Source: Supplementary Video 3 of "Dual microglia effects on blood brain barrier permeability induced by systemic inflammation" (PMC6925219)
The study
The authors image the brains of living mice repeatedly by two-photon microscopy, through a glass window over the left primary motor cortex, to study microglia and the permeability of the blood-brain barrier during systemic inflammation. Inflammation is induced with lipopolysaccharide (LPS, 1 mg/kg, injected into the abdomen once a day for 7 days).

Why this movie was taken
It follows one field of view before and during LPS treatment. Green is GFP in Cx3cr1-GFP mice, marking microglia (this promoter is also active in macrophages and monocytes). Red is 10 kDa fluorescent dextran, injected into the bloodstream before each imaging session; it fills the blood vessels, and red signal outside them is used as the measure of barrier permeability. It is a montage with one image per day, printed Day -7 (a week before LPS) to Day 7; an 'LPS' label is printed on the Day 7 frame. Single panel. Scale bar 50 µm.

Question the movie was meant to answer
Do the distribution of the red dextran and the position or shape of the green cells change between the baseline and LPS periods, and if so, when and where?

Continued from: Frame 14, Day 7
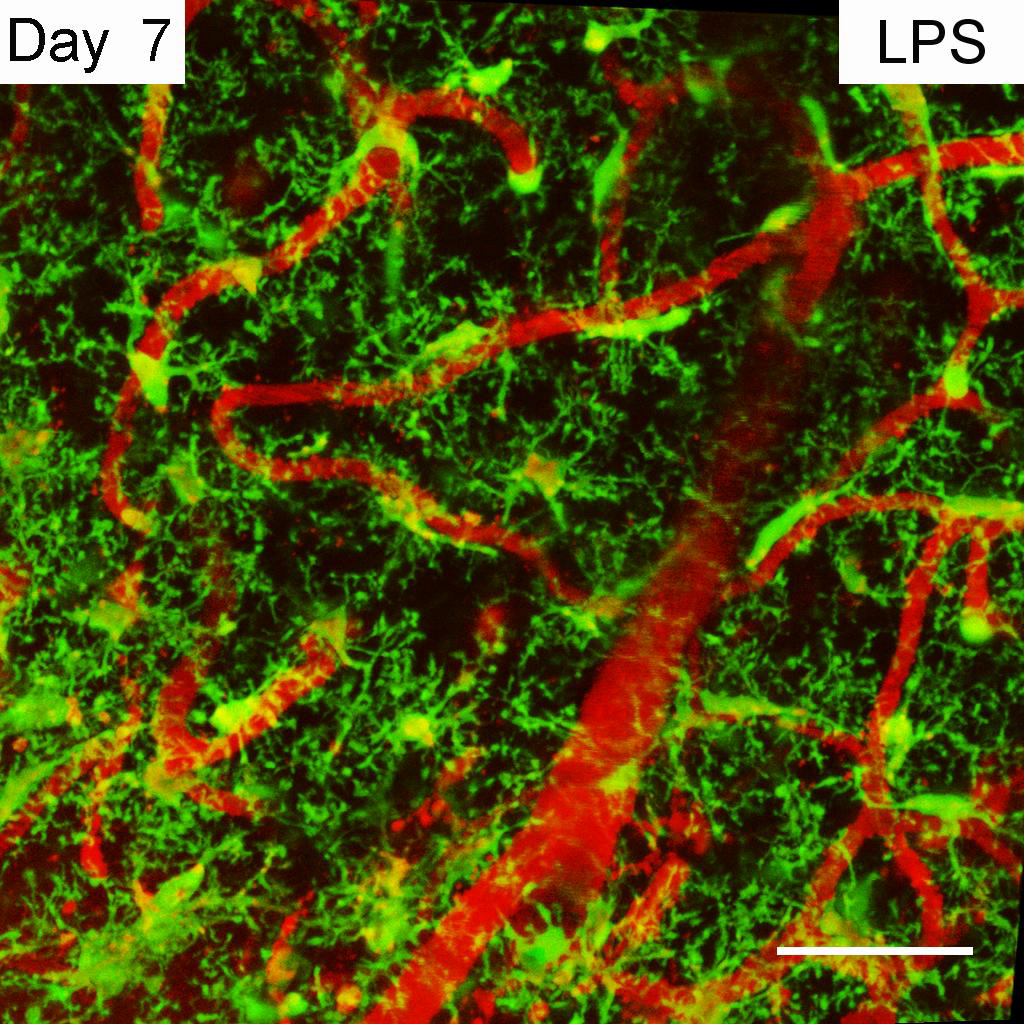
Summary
Microglia patrol the cortex with fine processes, while endothelium, supported by unlabelled pericytes and astrocyte endfeet, keeps blood-borne tracer inside the vessels. From Day -7 to Day -1, the GFP-positive cells tile the parenchyma. Some already touch vessels and a few appear to change place, but the 10 kDa dextran stays confined.

LPS in the abdomen probably reaches this network through circulating cytokines and activated endothelium. On Day 1, a soma wraps the central capillary. By Day 2, somata are enlarged, processes are thick and sparser, and the tiling has gaps. Soma area peaks near twice baseline on Days 3 and 4. From Days 4 to 7, many cells lie flattened along capillaries and fine arbors return to Day -1 density, so vessel association outlasts the bushiest morphology.

Dextran between the vessels stays at baseline through Day 3 in most of the field. It rises from Day 4 at the lower left and beside the large vessel, and by Day 7 is raised everywhere, about twofold even near the central capillaries, although the lumens are no brighter. This fits slow, diffuse leakage. Chemokine-guided migration could explain the relocation, but daily images cannot prove that the same cells moved.

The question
Yes for the GFP-positive cells, and probably for dextran. The cells change first: vessel wrapping begins on Day 1 and reactive shape is widespread on Day 2. Outside the hazy lower-left area, somata touching vessels number 11–22 before LPS, 19–20 on Days 2 and 3, 24–25 on Days 4 and 5 and 27–28 on Days 6 and 7. Larger somata and better-filled vessels inflate the later counts somewhat. Extravascular dextran follows from about Day 4, earliest and strongest around the lower large vessel and lower left, and reaches the central parenchyma by Days 6 and 7.

The movie answers the question partly. The cell response is clear. Leakage is likely but less certain, because imaged depth drifts, GFP background also rises, and weak filling on Day 2 could hide a small leak. Tissue dextran changes little in the study's saline movie, but also in its other LPS movie. The order suggests, but cannot prove, that microglia affect the barrier.

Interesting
Processes are thickest on Day 2 and somata largest on Days 3 and 4, whereas fine arbors and vessel contact coexist on Day 7. Shape and position may be controlled separately, or repeated LPS may induce tolerance. Confidence is moderate; volumetric tracing plus a single-dose comparison would test this.

Tracer gathers earliest at the lower left and beside the large vessel, although many microglia sit on capillaries elsewhere. Vessel type may set vulnerability, or flattened cells may protect capillaries. Confidence is low, since depth and scatter could exaggerate the corner; 3D stacks with artery or vein labels, tight-junction staining and ablation of vessel-associated cells would help.

Several somata look mixed in both channels from Day 2 on, yet clear parenchymal examples do not stand out in the study's dextran-only version of these images. GFP spillover explains them better than tracer uptake. Confidence is moderate, because that version is processed; imaging without tracer and lysosomal co-staining would settle it.

